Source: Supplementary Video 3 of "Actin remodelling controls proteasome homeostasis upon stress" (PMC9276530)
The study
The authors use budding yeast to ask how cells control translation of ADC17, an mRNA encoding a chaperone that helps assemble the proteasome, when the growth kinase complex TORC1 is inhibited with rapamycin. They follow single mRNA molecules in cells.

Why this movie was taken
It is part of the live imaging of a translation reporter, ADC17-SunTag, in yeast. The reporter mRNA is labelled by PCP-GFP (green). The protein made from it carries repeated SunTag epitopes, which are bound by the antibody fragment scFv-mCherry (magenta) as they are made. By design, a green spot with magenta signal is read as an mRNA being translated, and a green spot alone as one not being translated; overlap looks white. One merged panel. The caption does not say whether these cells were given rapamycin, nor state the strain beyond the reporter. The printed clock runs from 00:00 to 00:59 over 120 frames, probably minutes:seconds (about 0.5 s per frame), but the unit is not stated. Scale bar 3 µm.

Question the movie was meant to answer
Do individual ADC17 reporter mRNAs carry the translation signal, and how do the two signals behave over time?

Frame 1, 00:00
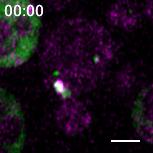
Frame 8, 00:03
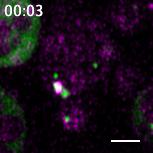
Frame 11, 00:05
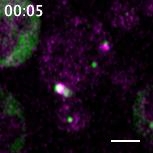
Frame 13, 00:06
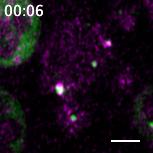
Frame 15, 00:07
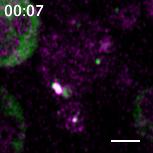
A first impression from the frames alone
A long-lived, almost immobile body seems to hold loaded and nearly bare ADC17 reporter mRNAs together. Seen: the focus is much brighter and larger than single mRNAs, moves well under a micron in a minute, and keeps both PCP-GFP and scFv-mCherry. PCP-GFP-rich and scFv-rich parts are often separately visible within it. Known: SunTag reporters are usually read as single messages, each with its own load. Inference: this may be a local translation site or anchored cluster of several messages in different states, not one heavy polysome. If so, counting it as one translating mRNA would bias the assay. The notes cite work placing assembly-chaperone mRNAs at cortical actin patches, which makes anchoring plausible, but no actin is marked here.

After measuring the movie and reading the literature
Two unusually bright, slow reporter mRNA spots
In both yeast cells filmed with this translation reporter, one slow spot was about three to four times as green as an ordinary mRNA spot and also carried the translation tag, so it probably holds several messages, but whether they are being translated there or are a clump made by the reporter is untested.

The untested part comes first. Translation inside this body, its cause and its attachment need calibration, ribosome release, an actin marker and a no-reporter control. None exists in these files.

What is seen: in 2 of 2 SunTag movies, one central cell each, there is one unusually bright, slow, two-colour focus. In the main movie it lasts 120 of 120 frames and usually has a satellite about 1 µm away. Its PCP-GFP signal is 3.7 times the median of other spots, a figure held down by clipping in 97.5% of frames. None of 360 other spot detections exceeds 2.5 times their median. Video 4 gives 3.0 times, but there 7 of 431 other detections exceed 2.5 times and 2 reach focus brightness.

Every reporter mRNA carries the same PP7 array. Extra ribosomes would add magenta, not green. Several mRNAs in one body is therefore likelier than one heavy polysome. The body is also confined: its mean squared displacement levels off near 0.1 µm2, while mobile spots pass 0.25 µm2 within five frames. Yet a modest spot in Video 4 is equally still, so stillness does not mark a cluster.

The claim that loaded and bare messages sit together is weaker. In the main movie the colour offset, 0.126 µm, matches isolated spots, 0.116 µm. In Video 4 it is 0.21 µm and systematic, one case in favour. In the main movie's last frames the large body loses magenta more sharply than in any other of 108 windows while its green holds, but the satellite's gain is not significant. In Video 4 a neighbour seemed to split off; tracking back shows it came from outside, overlapped and went away. So visiting is seen, but release from the body is not.

A clump made by the reporter is about as likely as a translated cluster: 24 SunTag and 24 PP7 repeats from a plasmid, and an antibody fragment that also marks finished protein. Movies without SunTag show no clear equivalent, a weak control. Edge position is expected, because spots circle an excluded centre.

The paper scores puncta as mRNAs. Fig 3e object 1 looks like such a body and is labelled one translating mRNA; Figs 3f and 4c plot percentages only. Translated multi-mRNA granules are known in yeast for translation-factor mRNAs (PMC6504908). What remains new is a possible similar case with an ADC17 reporter in two cells; whether it biases the published percentages is untested.

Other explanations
1. Reporter-made aggregate (finished SunTag protein or scFv-mCherry clumps, and/or PP7-PCP decay fragments in a P-body-like granule), 0.35. For: 24xSunTag and 24xPP7 with PCP-2xEGFP, reporter on a p416 plasmid; no clear equivalent without SunTag (weak). Against: nothing decisive. Not excluded.
2. One mRNA with a heavy polysome, 0.1. For: heavy magenta. Against: ribosomes add scFv, not PP7 sites; green is at least 3x. Focus-plane loss makes some reference spots dim, but the main focus still exceeds their 90th percentile 2.6-fold.
3. Transcription site with nearby cytoplasmic mRNAs, 0.1. For: bright, fixed. Against: SunTag signal in the same body; no nuclear marker to test it.
4. Several mRNAs close by chance or passing, 0.1. For: Video 4's neighbour is a passer-by; the main satellite could be one. Against: the large body itself stays bright for 120 frames in each movie.
5. Actin-patch or Ede1 anchoring (a cause, compatible with a cluster). For: the source reports 29-40% of ADC17 mRNA at Ede1. Against: it calls patch contacts 'transient and dynamic'; no marker here.
Saturation lowers the ratio; channel error explains most colour splitting in the main movie.

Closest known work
Nearest opened: PMC6504908 (passages). Yeast translation-factor mRNAs lie in large multi-mRNA granules in growing cells, sized by smFISH, with TRICK evidence of translation. Same: several mRNAs in one translated focus in yeast. Differs: other mRNAs at endogenous loci, granules directed to the daughter. Left as new: only that a similar-looking body occurs with an ADC17-SunTag plasmid reporter in 2 cells, with SunTag signal seen live.
PMC10792233 (opened, passages): Ede1 phase separation recruits ADC17 mRNA to actin patches; it discusses translation in phase-separated structures as a possibility. No multi-mRNA body in those passages.
PMC9276530 (source, opened): puncta scored as mRNAs.
PMC4536303 (not opened, abstract only): glycolytic mRNAs in granules of translationally active mRNAs.
MS2/PP7 decay-fragment artefact in yeast: recalled, not found by search, a lead only.

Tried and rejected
First fit had the focus outside its bounds; its focus values were discarded. A unit leaving the Video 4 focus: rejected, the neighbour had come from outside. Loaded material moving to the satellite in the main movie: downgraded, satellite gain p = 0.07. Green and magenta parts in the main movie as evidence alone: rejected, offset equals isolated spots. Slow magenta decline as run-off: compatible with bleaching. Edge position as anchoring: rejected. Movies without SunTag as a clean negative: weak.

